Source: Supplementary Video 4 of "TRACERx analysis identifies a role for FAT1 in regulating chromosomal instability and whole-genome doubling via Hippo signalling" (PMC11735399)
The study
The authors deplete or knock out FAT1, a tumour suppressor gene often altered in non-small-cell lung cancer, in human cell lines, and test what this does to DNA repair, chromosome segregation, cell division and nuclear shape.

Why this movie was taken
It is the control for higher-resolution live imaging of mitosis and of the daughter nuclei. The cells are human hTERT RPE-1 (retinal pigment epithelial) cells carrying FUCCI cell cycle reporters and H2B-mTurquoise, treated with control siRNA. Fields with G2 cells were chosen by their high mVenus-geminin signal. A single greyscale channel is shown, without a colour key; it is most likely H2B-mTurquoise, which marks chromatin. The methods give z stacks (25 steps, 0.5 µm apart) every 5 min for up to 12 h, by confocal or deconvolved widefield microscopy; which was used here is not stated. No clock is printed, and the interval of this file is not confirmed. Scale bar 10 µm.

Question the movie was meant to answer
In control cells, how do the chromosomes separate at mitosis, and what do the daughter nuclei look like afterwards?

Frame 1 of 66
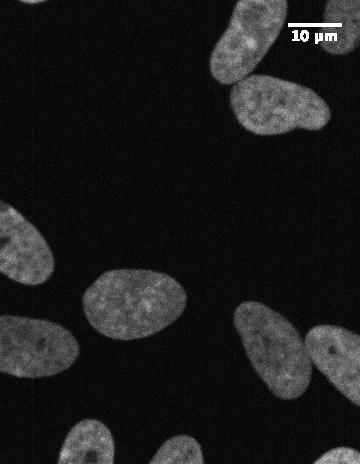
These are RPE-1 cells, flat, non-cancerous human epithelial cells immortalised with telomerase, and only their chromatin is visible, most likely through H2B-mTurquoise built into nucleosomes. In interphase the lamina and the chromatin it encloses keep the nucleus smooth. At mitosis the cell normally condenses its duplicated chromosomes, dismantles the envelope, and aligns sister chromatids on a spindle. Once every kinetochore is attached, separase cuts cohesin, the sisters part, and an envelope re-forms around each set. Lagging chromosomes or chromatin bridges at that step can leave micronuclei or misshapen daughter nuclei, which is what the study looks for after FAT1 loss. This control siRNA movie sets the baseline.

Every cell in view is now in interphase: the nuclei, up to about 19 µm long, have continuous outlines, finely mottled chromatin and darker patches that are probably nucleoli, with no condensed chromosomes or metaphase plate. Some are probably in G2, since fields were picked for high geminin, but that reporter is not shown, and chromatin texture alone cannot identify them. I see no clear micronuclei. One nucleus in the upper pair narrows into a blunt lobe and its neighbour is slightly waisted, so even control nuclei vary in shape before any division seen here.

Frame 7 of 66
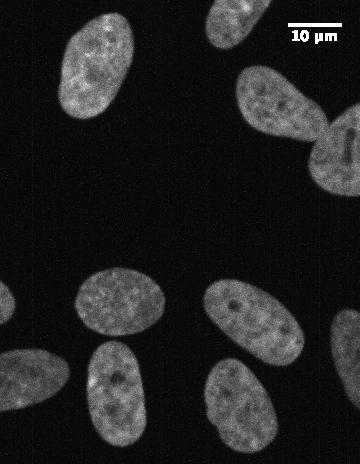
The cells remain in interphase and are crawling, carrying their nuclei with them. Nuclei advance about 14–20 µm from opposite sides, too unlike one another to be stage drift. At lower right, two nuclei cross in projection and separate with outlines intact, so one cell probably slid over or under its neighbour. Actin and myosin, with microtubule motors pulling through the LINC complex, usually move nuclei this way, but none is labelled here.

The same forces probably deform the nuclei. The lobe in the upper nucleus softens into a taper, which suggests a reversible bend rather than a fixed envelope defect. The long dark slot in its new neighbour could be a fold or an elongated nucleolus.

The central nucleus changes shape repeatedly, then shortens from about 19 to 16.5 µm, while its chromatin keeps the same fine texture it had at the start. Rounding or tilting explains that better than early condensation; no distinct chromosomes are visible, so I would not call prophase yet.

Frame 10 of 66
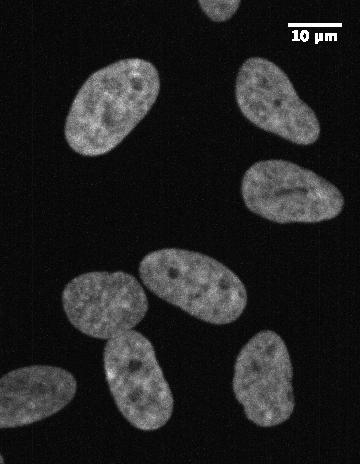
The cells are still in interphase and migrating, and their nuclei turn as well as travel. In the nucleus with the long dark slot, the slot swings through roughly 75° while staying within the chromatin. A lasting fold or nucleolus would turn this way with the nucleus, probably under dynein or actin forces acting through the LINC complex. The nucleus at lower right travels about 13 µm, while the one below it moves a different way.

The upper-right nucleus has lost contact with its neighbour, yet a clear waist has returned on one side. Pressure from that neighbour cannot be holding the shape; its own cytoskeleton or a locally softer lamina might. My earlier reading of a simple reversible bend was too strong.

The central nucleus is now about 15.5 µm long, dented on one side and finely granular, without the distinct nucleolar patches its neighbours show. It is the best candidate for entering prophase, but no separate chromosomes are resolved yet.

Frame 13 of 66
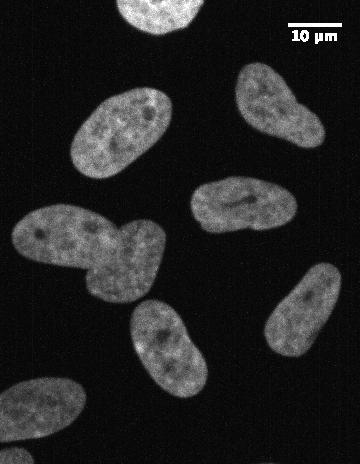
The cells stay in interphase, and one crosses its neighbour. The nucleus with two round nucleoli slides past the finely granular one, overlaps it in projection and comes out on its other side. It travels about 24 µm in all, more than half of that in the last frame step, with its outline and nucleolar pattern intact. The cell probably crawled over or under its neighbour, perhaps with the tail releasing suddenly at the end.

The granular nucleus has changed from rounded to longer and angular, with no resolved chromosomes. This weakens the case for prophase, since a cell entering mitosis usually keeps rounding and condensing; crowding may explain the earlier shape.

The lower-right nucleus narrows as it moves about 15 µm, while the upper-right one keeps its one-sided waist, which deepens. The lower nucleus dents briefly and partly recovers, so some deformation is elastic. Its persistent bright peripheral focus is compact chromatin, possibly the inactive X of these female-derived cells.

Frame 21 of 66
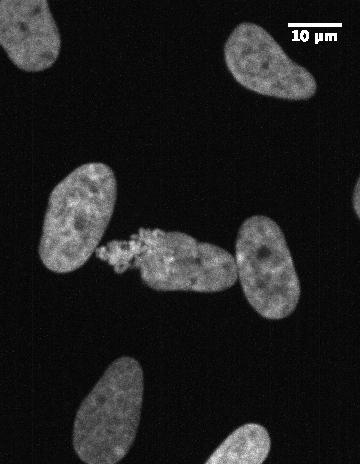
The granular cell has entered mitosis, so I was wrong to doubt it as the prophase candidate. Its nucleus first shrinks in projection and buckles into a bent, indented shape without resolved chromosomes. Between one frame and the next it then unfolds into a rounder body with a small lobe, packed with distinct condensed threads. One frame later the smooth boundary has gone and the chromosomes form a ragged cluster, so the envelope has probably broken down and prometaphase begun.

Cyclin B–Cdk1 normally drives this switch, activating condensin and dissolving lamina and nuclear pores. In HeLa cells, condensation also unfolds the envelope and raises its tension before breakdown (PMC13434721), which fits the sudden unfolding. The earlier buckling may reflect dynein and centrosomes pulling on the envelope, or cell rounding.

The adjacent slot-bearing nucleus buckles first, notching even on sides facing away from the mitotic nucleus while that is still uncondensed, so pressure from a rounding mitotic cell is unlikely to have started it. Later it is angular, with a flat face toward the mitotic cell, as another interphase nucleus overlaps its far end. It lengthens as the chromosomes overlap it in projection, its chromatin uncondensed. The overlap hides some chromosomes, so alignment cannot yet be judged. The other visible nuclei remain in interphase.

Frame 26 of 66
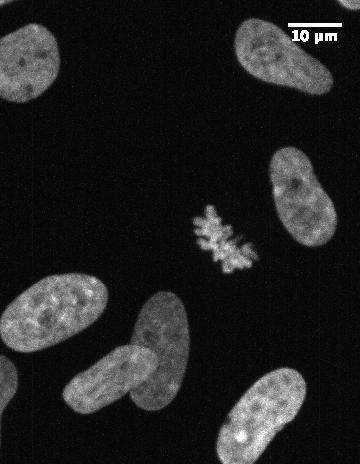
The spindle has gathered the chromosomes into a plate, taking the cell from prometaphase to metaphase or close to it. The scattered cluster first opens into a broad band, then becomes a compact plate about 15 µm long, seen nearly edge-on, within three frame steps. That would be about 15 min if the interval is 5 min. Arms stick out from both faces, as expected when kinetochores hold centromeres at the equator while chromokinesins push the arms outward. No chromosome clearly sits apart at a pole, though one blurred patch beside the plate could be out of focus. Sister chromatids have not separated, so the checkpoint may still be holding separase inactive.

The chromosomes travel about 18 µm over the interval, some 7 µm of it after the plate has formed. The plate swings by about 15° in one step and then roughly holds its angle, probably as the rounded cell shifts and cortical dynein, pulling on astral microtubules, settles the spindle's orientation.

The slot-bearing nucleus, now free of the chromosomes, wrinkles and narrows as it crosses the dim one. Its streaks are probably folds, and its chromatin remains uncondensed. The nucleus beside the mitotic cell gains a waist without touching another nucleus.

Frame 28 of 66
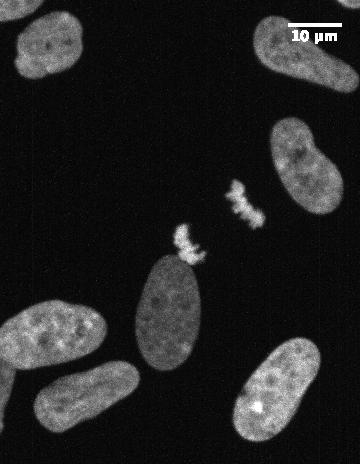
The mitotic cell has entered anaphase, so the spindle checkpoint has released separase and sister chromatids have come apart. One frame after the plate, the chromosomes form two ragged, roughly parallel bands with a dark gap, still joined in places by arms. This is probably early anaphase, although a tilted ring-shaped plate could look similar. By the next frame, two compact sets lie about 13 µm apart, each roughly 8–10 µm long. Kinetochore microtubules probably shortened while the central spindle pushed and cortical dynein pulled the poles apart.

Short arms trail from one set toward its sister, but I see no lagging chromosome or histone-bearing bridge, which suggests a clean separation. Ultrafine bridges lacking histones would be invisible, and the next nucleus overlaps one set's edge.

The slot-bearing nucleus clears the dim one with its outline intact. The upper-left nucleus gains a small corner lobe, and the waisted one deepens its notch on the side away from the dividing cell. Direct pressure from that cell is therefore an unlikely cause.

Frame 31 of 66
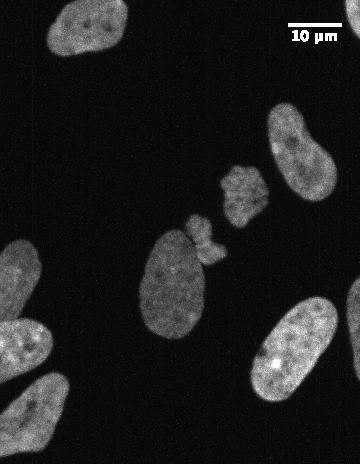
The dividing cell moves from late anaphase into telophase, and its two chromosome sets become young nuclei. The sets stay compact one frame after separation, then dim and broaden. The upper daughter reaches about 9 × 11 µm, with a scalloped rim and dark clefts probably marking still-distinct chromosomes. Falling Cdk1 activity and phosphatases normally let the envelope re-form and chromatin loosen, and nuclear import then swells the nucleus. But its area nearly doubles in a single frame step and its summed signal rises too, so the set has probably turned face-on as well, and much of the apparent swelling may be that turn.

The daughters part to about 14 µm, then return to about 11 µm, probably as the spindle disassembles and the cells reshape. The lower daughter is narrow and two-lobed beside the dim nucleus; tilt or crowding could cause this, so it is not yet an abnormal shape. No bridge or micronucleus is visible, supporting clean segregation.

The upper-left nucleus keeps its corner lobe as it starts to leave the field, and the waisted nucleus keeps a notch about 1 µm deep, so those deformations last for several frames at least.

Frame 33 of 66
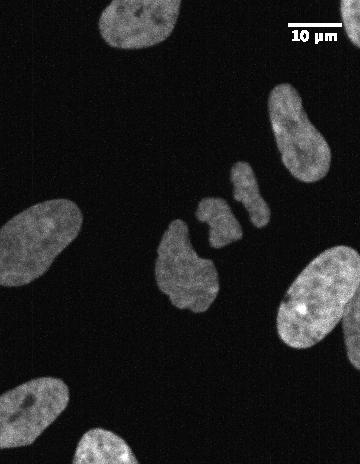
The daughter nuclei are being remodelled as the cells leave mitosis, and they stay two separate, compact bodies. The lower one fills out from two thin lobes to a notched block about 10 × 6.5 µm, its surface smoothing, as expected when an envelope seals around decondensing chromatin. The upper one narrows over two steps to a rod about 13 × 4.5 µm. A growing nucleus should not thin like this, so it has probably turned edge-on, which supports the turn suspected earlier. The daughters draw in from about 11 to 8 µm apart, probably as the cells reshape. No bridge or micronucleus is visible.

The large dim nucleus beside them goes from a smooth oval to deeply indented, with a scalloped far edge and faint streaks, and its projected area falls by nearly a third, from about 200 to 140 µm². Its cell has probably drawn in, letting the flattened nucleus thicken and its lamina slacken; in fibroblasts, lamina folds appear in rounded cells and smooth out on spreading (PMC10308086). The hollow faces the lower daughter, so pressure from that cell may shape it, but the far-side wrinkling suggests lost tension. The mitotic cell's nucleus buckled similarly before condensing, so prophase is also possible, but no chromosome threads are resolved.

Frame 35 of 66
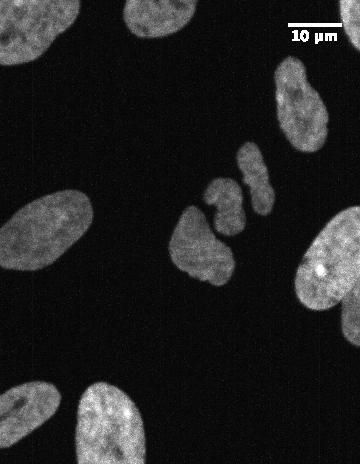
The daughter nuclei are settling into early G1 shapes, with more change in contour than in size. The lower one loses its angular corners over two steps and becomes a smooth hooked body still about 11 µm long, as expected if a sealed envelope and new lamina round off decondensing chromatin. Its persistent notch faces away from its sister, where the spindle pole lay. New nuclei often keep a hollow beside the centrosome, so this is probably a remnant of the curved chromosome set rather than a defect. The upper one remains a rod, about 14 × 4.5 µm. The daughters hold about 8 µm apart, so their approach has stopped, and no bridge or micronucleus is visible.

The dim nucleus stays contracted: its projected area slips further, from about 140 to 120 µm², and its far edge keeps small scallops, although the hollow becomes a little shallower. No condensed threads appear. Its cell has therefore probably not respread, and slack folds in the lamina still fit better than prophase, although the mitotic cell's nucleus also shrank and buckled before condensing. The waisted nucleus also shrinks slightly in projection and keeps its end lobe, still without a touching neighbour.

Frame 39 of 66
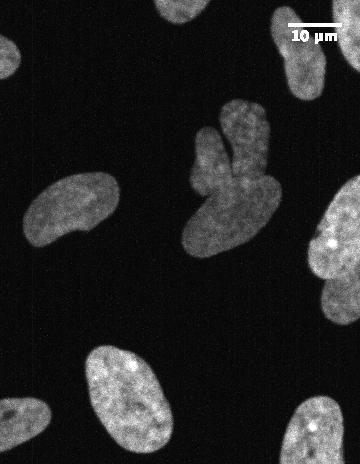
The daughter nuclei are expanding in early G1 as chromatin decondenses and, normally, nuclear import and flattening of the respreading cells enlarge them. The upper one widens from a 4.5 µm rod to about 8.5 µm with its length little changed, mostly around one frame step, so turning face-on probably adds to real growth. The lower one loses its hook as its notch fills and lengthens to about 13 µm, supporting a remnant of the chromosome set rather than a defect. Both show coarse mottling with dark patches, perhaps nucleoli re-forming. A clear cleft separates them along most of their length, without a visible bridge or micronucleus, though their lower ends now overlap the dim nucleus in projection.

That dim nucleus first cups the lower daughter, then unfolds into a smooth oval about 20 µm long with even chromatin. Its buckling was therefore mechanical and reversible, not prophase. The left oval nucleus gains a dent without a touching nucleus, while the waisted one pinches to a small tip and then broadens, so control interphase envelopes remain pliable.

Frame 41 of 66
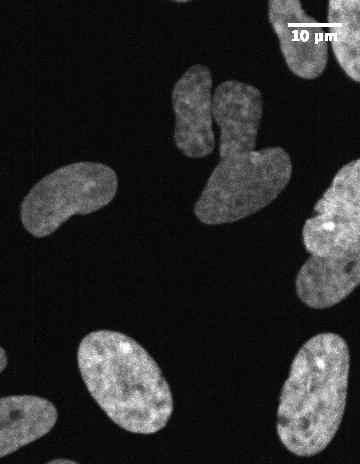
The daughter nuclei keep expanding in early G1, and their cells have begun to move. The formerly lower daughter lengthens steadily from about 13 to 17.5 µm and widens slightly. It slides about 10 µm past its sister and clears the dim nucleus, and its outline is smooth and complete. Nuclear import and cell spreading probably enlarge it, while actin or microtubule forces stretch it as the cell starts to crawl. The sister develops a gentle waist where it nears the dim nucleus, perhaps from crowding, since their ends still overlap in projection. The daughters touch or overlap briefly, then a narrow dark gap reopens. No histone-bearing bridge or micronucleus appears, which strengthens the reading of clean segregation.

The dim nucleus moves about 6 µm and tapers at one end, its chromatin still uncondensed. The left oval nucleus deepens its dent into a bean shape with no neighbour touching, so this control nucleus is probably bent by its own cytoskeleton, perhaps around the centrosome.

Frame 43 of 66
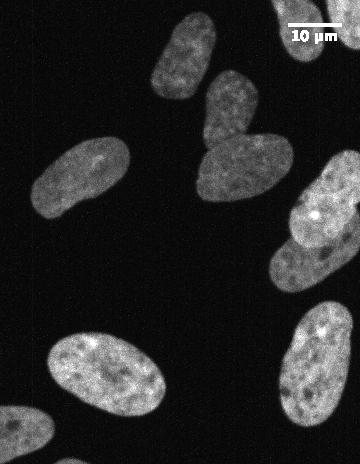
The daughter cells are now moving apart in early G1. Almost all the motion comes from the daughter that had slid past its sister: its nucleus travels about 10 µm away and tilts, while the sister shifts only about 2 µm, so their centres go from about 8 to 13 µm apart. Actin-driven crawling probably carries it. Whether abscission is finished cannot be seen, but a clear gap now separates the nuclei with no histone-bearing bridge or micronucleus, which is stronger evidence of clean segregation than when they lay side by side.

The moving nucleus stops lengthening (about 17 µm) and widens to about 8.5 µm, so part of its earlier elongation was probably stretch rather than growth. The sister loses its waist and becomes a smooth, tapered oval, still overlapping the dim nucleus, so that waist was reversible.

Interphase nuclei also recover: the left nucleus's dent becomes shallow, and the notched bright nucleus on the right smooths while overlapping its neighbour. The lower-left nucleus turns by about 30°, carrying its bright focus with it.

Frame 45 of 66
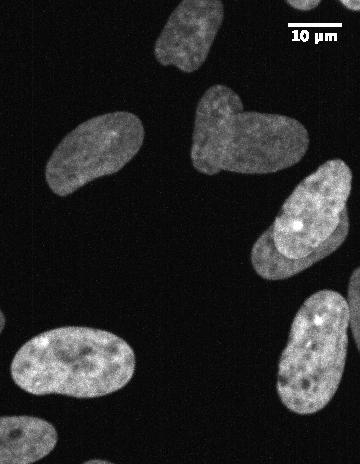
The daughter cells keep separating in early G1, and this time both take part. The daughter that left first moves about 4 µm further out and begins to leave the field. Its sister slides about 4 µm the other way, so their centres go from about 13 to roughly 18 µm apart. No histone-bearing bridge stretches between them and no micronucleus appears, so clean segregation holds up as they pull apart. The outgoing nucleus does gain a small notch in its trailing end, a place where cytoskeletal pull or the centrosome could indent a soft young envelope. It appears well after a smooth stage, so it is probably not a segregation defect.

The sister now lies across the dim nucleus's end, its near-full length of about 16.5 µm visible. The dim nucleus swings and moves toward it, so one cell probably slides over the other.

The lower-left nucleus turns about another 25°, its focus keeping its place in the chromatin, which supports whole-nucleus rotation. A new dent forms in its lower edge without a neighbour touching.

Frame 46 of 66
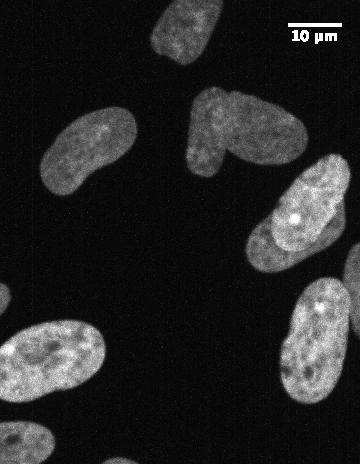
The lower-left interphase cell now moves fastest: its nucleus travels about 6 µm and turns nearly 20° as it starts to leave the field, its bright focus and dark patches keeping their arrangement. The dent in its lower edge stays almost where it was in the dish while the chromatin moves past, so it now lies about 6 µm further along the nucleus. If it is the same dent, something outside the nucleus, perhaps an actin cable, the centrosome or an unseen neighbouring cell, is pressing on a pliable envelope, and a fixed weak patch of lamina is less likely.

The dim nucleus swings about 25° around the staying daughter and exposes more of it. That daughter narrows from about 8.5 to 7 µm at unchanged length, probably squeezed or tilted rather than shrinking. The outgoing daughter's notch becomes shallower, supporting a reversible deformation. No bridge or micronucleus is visible. The left nucleus bends into a bean again, so its earlier recovery was only temporary.

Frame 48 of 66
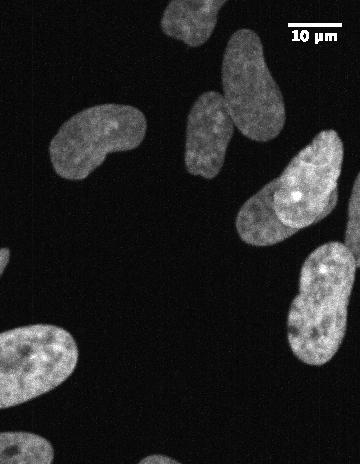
The interphase cell that lay across the staying daughter now pulls free. Its dim nucleus moves about 8 µm and swings by some 40°, kinking with a crease midway and then straightening into a pear about 21 µm long, so the envelope bends and recovers as the cell reorients. The exposed daughter is about 16.5 × 8 µm, so its earlier narrowing was probably tilt or squeezing. Its free end gains a small notch, but no bridge or micronucleus appears beside it, as expected after clean segregation. Its sister is mostly out of view.

Four interphase nuclei on the right travel the same way while the staying daughter hardly moves, which argues against stage drift and suggests these cells crawl together. The lowest of them deepens its waist and narrows, while the bright one above it tapers toward its leading end, probably under cytoskeletal pull.

The left nucleus bends more sharply. The lower-left nucleus has lost its dent, so my outside-obstacle idea is now less certain: a brief cytoskeletal indentation would fit equally well.

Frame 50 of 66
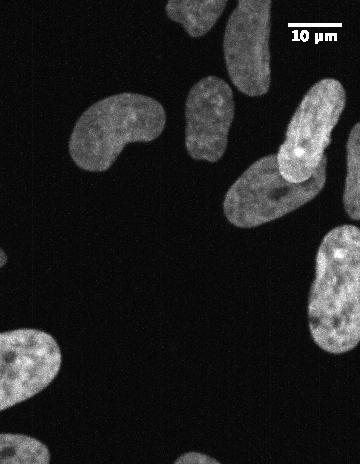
The crawling interphase cells are deforming one another's space and their own nuclei, most clearly where two overlap. The bright nucleus moves about 9 µm, sliding off the nucleus beneath it in projection, which shifts only about 3 µm. Its envelope first becomes bumpy and creased, then draws out smoother as the nucleus narrows from about 11 to 7.5 µm, while its bright chromatin focus persists. Actomyosin squeezing or pulling through the LINC complex could do this, although tilt may contribute to the narrowing. The uncovered neighbour shows a dark slot, probably a nucleolus or fold.

The staying daughter moves about 3 µm, keeping its 16 µm length and the small notch in its end. No micronucleus appears beside it, which fits clean segregation. The dim nucleus clears it and starts leaving the field.

The waisted nucleus largely fills out, while the left nucleus bends further with no neighbour touching. Speeds and headings on the right now diverge, weakening my suggestion that those cells crawl together.

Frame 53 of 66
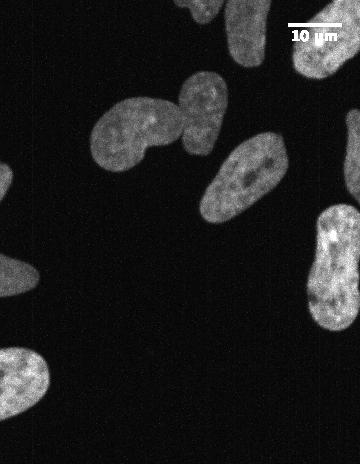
The control cells are separating after their overlap, and the bright nucleus is now the fastest. It travels about 21 µm over three steps, roughly 5, 9 and 6 µm, and its bright focus persists. Its creased edge is smooth one frame later, then a one-sided dent appears, so the creasing was transient, probably from actomyosin or LINC-mediated forces.

The uncovered neighbour turns by about 20° at a steady length of about 20 µm. Its dark slot resolves into two rounded patches, so these are probably nucleoli rather than a fold. The corner at its formerly overlapped end persists, so pressure from the bright cell is not needed to hold it.

The staying daughter loses its end notch and remains about 16 µm long without a visible micronucleus, so that notch was reversible rather than a segregation defect. The bean-shaped nucleus moves about 4 µm to meet it, already bent before contact and carrying its dent along, which favours its own cytoskeleton over a fixed obstacle. The lower-right nucleus's waist returns.

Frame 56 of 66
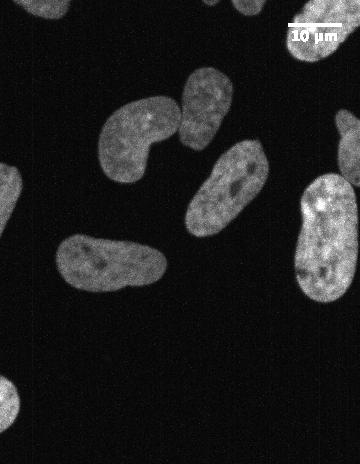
The control cells are in interphase and keep crawling, but each at its own speed and heading. The fastest is a cell entering from the left: its nucleus's leading tip advances about 3, 9 and 11 µm over successive steps. Its smooth taper then becomes a blunter, slightly wavy shape about 21 µm long with a small notch, probably as actomyosin and LINC-mediated forces move and deform it. The fast bright nucleus at upper right has slowed to about 3 µm over the whole interval.

The bean-shaped nucleus bends further, its free lobe lengthening while its overlap with the staying daughter shrinks to bare contact. Pressure from the daughter is therefore an unlikely cause. That daughter moves only about 1 µm, stays about 16 µm long and shows no micronucleus, still consistent with clean segregation.

The lower-right waisted nucleus moves about 6 µm while its waist softens. It meets a neighbour that had already necked into an end lobe before clear contact, so marked lobing occurs in controls too.

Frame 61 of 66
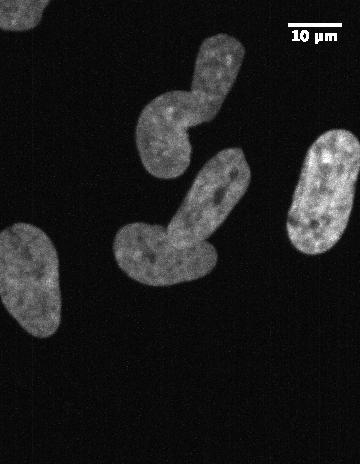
The control cells crawl over one another in interphase, their nuclei staying intact. The lower nucleus travels about 10 µm, slowly at first and then faster, to meet the two-nucleolus nucleus, which edges about 3 µm toward it. Their ends then overlap with added brightness, so they are probably stacked at different heights rather than fused. The lower one changes from a smooth taper to a curved shape as they cross, so contact may bend it.

The staying daughter moves about 6 µm and keeps its 16 µm length, without a visible micronucleus. The bean-shaped nucleus follows it, moving from bare contact to renewed overlap. Its bend sharpens slightly but was there throughout, still favouring its own cytoskeleton.

The waisted bright nucleus moves about 9 µm. Its concave edge first carries a bright chromatin ridge, perhaps a fold, then straightens while its bright focus persists. That waist, which lies on the side away from the lobed neighbour, is therefore reversible, probably reflecting changing actomyosin tension on a pliable lamina rather than a fixed defect.

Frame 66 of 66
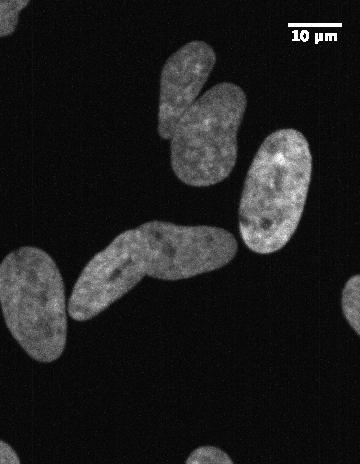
The two-nucleolus cell completes its crossing: its nucleus accelerates, travels about 23 µm over its neighbour's nucleus in projection and emerges on the far side intact. The crossed nucleus moves only about 5 µm and its curve opens into a taper, so crossing cells probably deform each other's nuclei transiently.

The bean-shaped nucleus first tightens its bend to a narrow cleft, then unfolds within two frames into a broad pear, a bright line, perhaps a crease or overlap edge, appearing midway. Even this long-lasting bend was reversible, as expected if cytoskeletal load held it rather than a fixed lamina defect. The daughter slides to its side and now measures about 19 µm, probably from stretching, G1 growth or fuller exposure. It still shows no visible micronucleus.

So the one division followed here separated without a visible lagging chromosome or chromatin bridge, though the other daughter was lost from view. Control nuclei bend and lobe, so transient shape change alone would not indicate FAT1 loss.

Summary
Chromatin in these control RPE-1 cells, most likely marked by H2B-mTurquoise, passes through one complete division while neighbouring interphase cells crawl. Times assume the unconfirmed 5 min interval. From frame 1 the nuclei are in interphase. By frame 21 (about 100 min), one nucleus has condensed its chromosomes and lost its smooth boundary, as when Cdk1 dismantles the envelope; the change from a bent nucleus without resolved chromosomes to resolved threads takes one frame step (19–20). The spindle normally captures kinetochores and aligns the chromosomes, which form a plate by frame 26 (about 125 min). Sister chromatids part around frame 27, about 30 min after the boundary is lost, and lie about 13 µm apart at frame 28 (about 135 min), as expected once separase cuts cohesin. The two sets then smooth and decondense as envelopes presumably re-form, and both nuclei are enlarging by frame 39 (about 190 min). The daughters separate from frames 41–45, and one leaves the field soon after. The other measures about 19 µm at frame 66 (about 325 min). Interphase nuclei meanwhile bend, overlap and often recover, probably under changing cytoskeletal load and cell spreading acting on a pliable lamina.

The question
In this control cell the chromosomes separate as two compact sets, with no visible lagging chromosome or histone-bearing bridge (frames 26–31); the gap between them is as dark as background at frames 28–29. The daughter nuclei begin notched or rod-like, smooth out (frames 33–39), and move apart with nothing visible stretched between them (frames 41–45). Neither shows a micronucleus while in view. Later notches are small and temporary, and the remaining daughter is smooth-edged and elongated at frame 66. In the paper's FAT1-depleted Video 5, by contrast, chromosomes sit off the plate and a small separate chromatin body persists beside a lobed daughter nucleus, so defects of that size would be recognisable in this display.

The movie answers the question partly: clearly for this one division, but one event cannot give an error rate. Overlapping nuclei could hide small fragments, ultrafine bridges would lack H2B, and one daughter was lost. Comparing it with FAT1-depleted cells needs many divisions.

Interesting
First, an interphase nucleus bends into a bean without visible contact (frames 39–48), tightens, then unfolds within two frames near frame 66. The centrosome or actomyosin could hold the bend. I am confident that it reverses, but not of the cause. Imaging actin, centrosomes and lamin A while inhibiting myosin II or disrupting LINC would test this.

Second, nuclei cross in projection and emerge intact (frames 10–13, 61–66), so these cells probably crawl over one another. Weak contact inhibition of locomotion could explain it. I am fairly sure of the crossings, but not of which cell is on top. Membrane labelling with z stacks would resolve this, and FAT1 depletion would test whether this atypical cadherin matters.

Third, some nuclei carry a lasting bright chromatin focus that turns with them (clear at frames 39 and 48). It could be the inactive X or another heterochromatin cluster. I am sure it persists, but its identity is a guess. XIST RNA FISH with H3K27me3 staining would test it.

